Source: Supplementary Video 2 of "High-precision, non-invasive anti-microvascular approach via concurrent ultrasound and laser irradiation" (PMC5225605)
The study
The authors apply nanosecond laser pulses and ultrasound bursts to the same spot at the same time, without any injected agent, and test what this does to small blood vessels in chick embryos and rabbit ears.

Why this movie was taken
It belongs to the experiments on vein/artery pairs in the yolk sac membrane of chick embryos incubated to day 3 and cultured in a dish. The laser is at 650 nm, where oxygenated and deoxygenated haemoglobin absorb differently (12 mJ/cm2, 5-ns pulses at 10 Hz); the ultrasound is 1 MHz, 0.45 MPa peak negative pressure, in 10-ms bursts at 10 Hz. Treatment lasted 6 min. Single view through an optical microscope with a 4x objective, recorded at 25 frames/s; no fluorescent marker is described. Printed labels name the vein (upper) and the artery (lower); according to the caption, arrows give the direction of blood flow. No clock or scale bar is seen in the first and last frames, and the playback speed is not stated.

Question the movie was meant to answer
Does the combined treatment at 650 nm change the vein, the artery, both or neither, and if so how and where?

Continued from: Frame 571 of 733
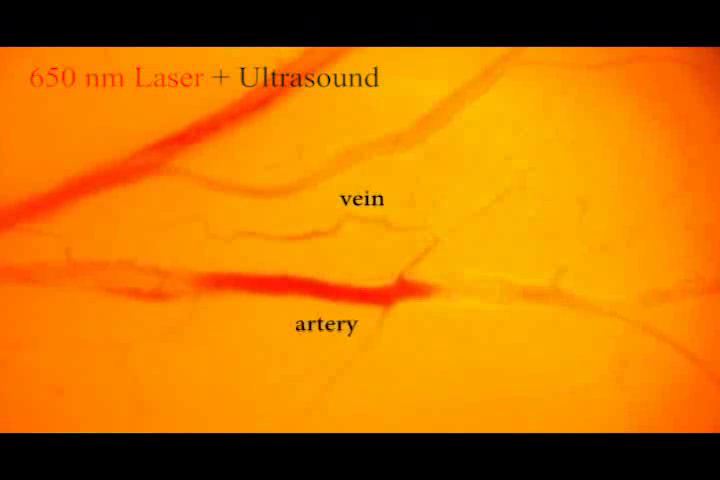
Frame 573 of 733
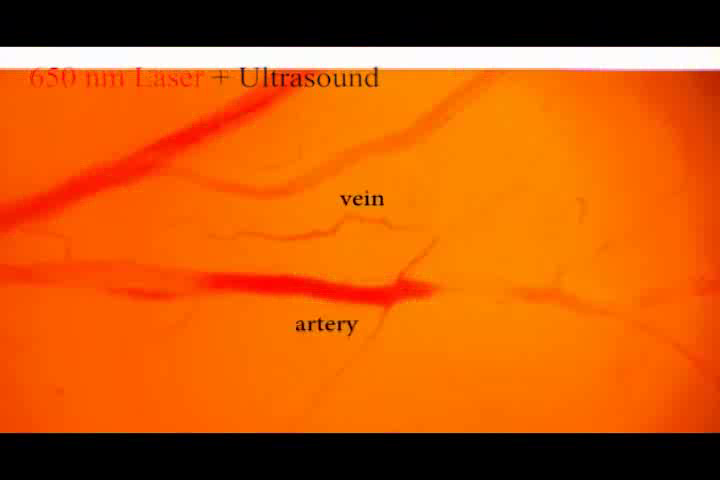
The artery remains short of red cells just past the side branch, with no separate new event over these two frames, about 0.08 s if playback is real-time. The whole membrane dims, and the vein and the fine branch below the artery gain contrast, as blood-filled channels should. The depleted stretch does not: the broad, faint band I took as possible dilute blood in an open lumen shrinks to a barely visible trace, so that reading was too strong. A nearly cell-free or narrowed lumen fits equally well.

The dense segment keeps its place at the branch and the thin blood beyond the gap stays put, consistent with red cells packed there and making no net progress. The vein reaches the trunk unbroken, and no red cells pool outside either vessel, so the obstruction remains arterial and without haemorrhage.

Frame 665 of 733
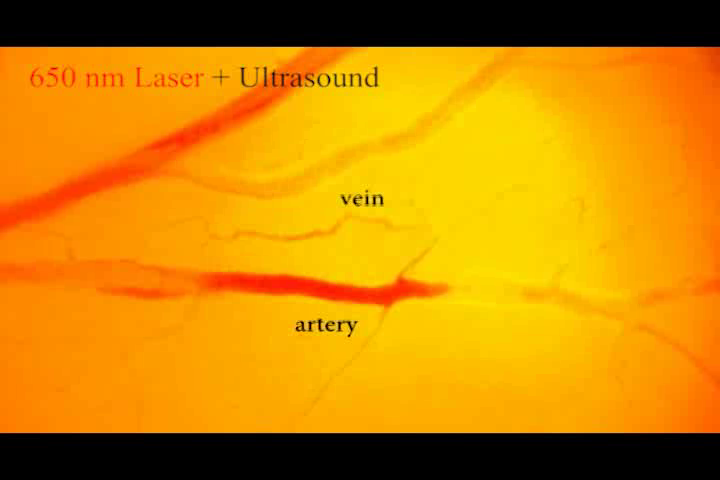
The artery's obstruction at the side branch persists, but the blood behind it is driven by a regular pulse. Once the light steadies, near frame 597, the tip of the dense segment pushes past the branch and draws back about every 28 frames, some 1.1 s of playback or 54 per minute. The branch stays put, and each excursion is roughly half the artery's width. Heartbeats are the likely driver; the rate is slow for a warm day-3 embryo, so cooling in the dish or altered playback speed may contribute. When the tip advances, the segment's rear end thins, so the packed red cells probably slide partly as a body.

None of these advances refills the pale stretch beyond, even though fine twigs are now sharper. Net flow through it is therefore probably very low. Bright margins have returned with the light, so spasm, compression and a cell-poor open lumen remain possible. The lumen behind the dense segment is also pale, so the packed cells form an isolated column.

The vein is continuous to the trunk and keeps its calibre, but under light like that at the outset its column is about half as dark. It may be receiving fewer red cells, although focus could contribute. Neither vessel shows escaped red cells.

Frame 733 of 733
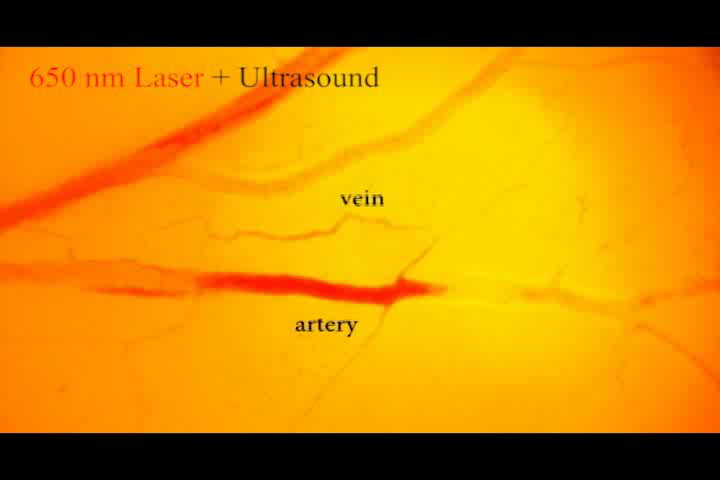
The artery ends the movie still obstructed just past the side branch, with blood working against the obstruction. Over about 2.7 s of playback the tip of the dense segment draws back, extends, withdraws, extends farthest and withdraws again at the same rhythm, while the branch stays put. Each advance carries slightly more red cells past the branch than the one before, so the obstructed lumen yields a little, yet the stretch beyond never refills. Red cells are packed in the dense segment with pale lumen on both sides and little net passage. A clot, stasis after endothelial injury, spasm or compression could each produce this; haemoglobin contrast cannot choose between them. In other work, cavitation in small vessels is held to cause contraction, clotting or haemorrhage [PMC6110758].

The vein remains continuous to the trunk and has not shrunk, though its column stays paler than at the outset. No red cells pool outside either vessel. The visible obstruction at 650 nm is therefore arterial, local and without haemorrhage. That fits selective absorption if this artery carries the less oxygenated blood from the embryo, but oxygenation is not measured here. Without single-treatment controls this movie cannot establish mechanism, and nothing shows whether the blockage is permanent.

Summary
Haemoglobin makes the yolk sac vessels visible, so the movie reports where red cells are rather than the walls themselves. Through frame 93 both vessels carry continuous columns, and the artery is nearly as wide beyond its side branch as before it. From about frame 107 the column beyond that branch thins, reaching about 60% of its starting width by frames 160-183 and about half by frame 257, while blood before the branch grows denser. From frame 327 to 537 red cells go on collecting before the branch, to about three times the starting signal, and the lumen behind them pales. The stretch just past the branch loses half its remaining signal between frames 419 and 483, empties around frames 521-549 and does not refill. From about frame 597 to the end the dense column's tip moves to and fro about every 1.1 s of playback, probably with heartbeats. The likely sequence is arterial thinning, then failing outflow, then a packed, isolated column. A frame near 87 is out of order and the middle of the movie is probably time-compressed, so playback time is not treatment time.

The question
The artery becomes obstructed at its side branch; the vein does not shrink, close or bleed. The answer is clear for location and partial for mechanism. The vein is not wholly unchanged: its calibre holds, but at similar light its column ends about half as dark as at frame 1, and paler still near the trunk. Reduced inflow could do this, and focus may contribute. The authors' caption calls the arterial change a clot; packed red cells fit that, but fibrin is not seen. Contraction and clotting are both proposed effects of cavitation in small vessels [PMC6110758]. The companion movie at 578 nm shows the opposite choice: the vein's contrast falls to about a fifth while the artery stays dark and filled. That supports wavelength-dependent selectivity, although pressure and fluence also differ and oxygenation is unmeasured. There is no single-treatment control or recovery period for the vessels.

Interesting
First, thinning precedes packing and emptying (frames 131, 183, 419, 549). I am confident of the order. Constriction may have caused the stasis, but the farther column broadened again as the gap opened (frames 487-537), so a slim red-cell stream in an open lumen is also possible. A fluorescent plasma tracer and endothelial label would separate lumen from red-cell column; calcium imaging and a contraction blocker would test for active tone.

Second, the packed column stops at the side branch yet still moves. Its rear thins as its tip advances, and successive advances carry slightly more red cells past the branch. It is probably sliding against a stop that yields a little. The movement is well supported, its cardiac origin only probable. Recording the heartbeat alongside red-cell tracking, and moving the treated spot relative to the branch, would test the driver and why it stops there.

Third, a short, dark, isolated stretch appears in the artery's lower strand, away from the main obstruction (visible by frame 323, to 733). It could be red cells trapped in a parallel channel, or simply a deeper lumen. My confidence is low. High-speed imaging and optical sectioning, with thrombocyte and fibrin labels, would distinguish stasis, clot and anatomy.

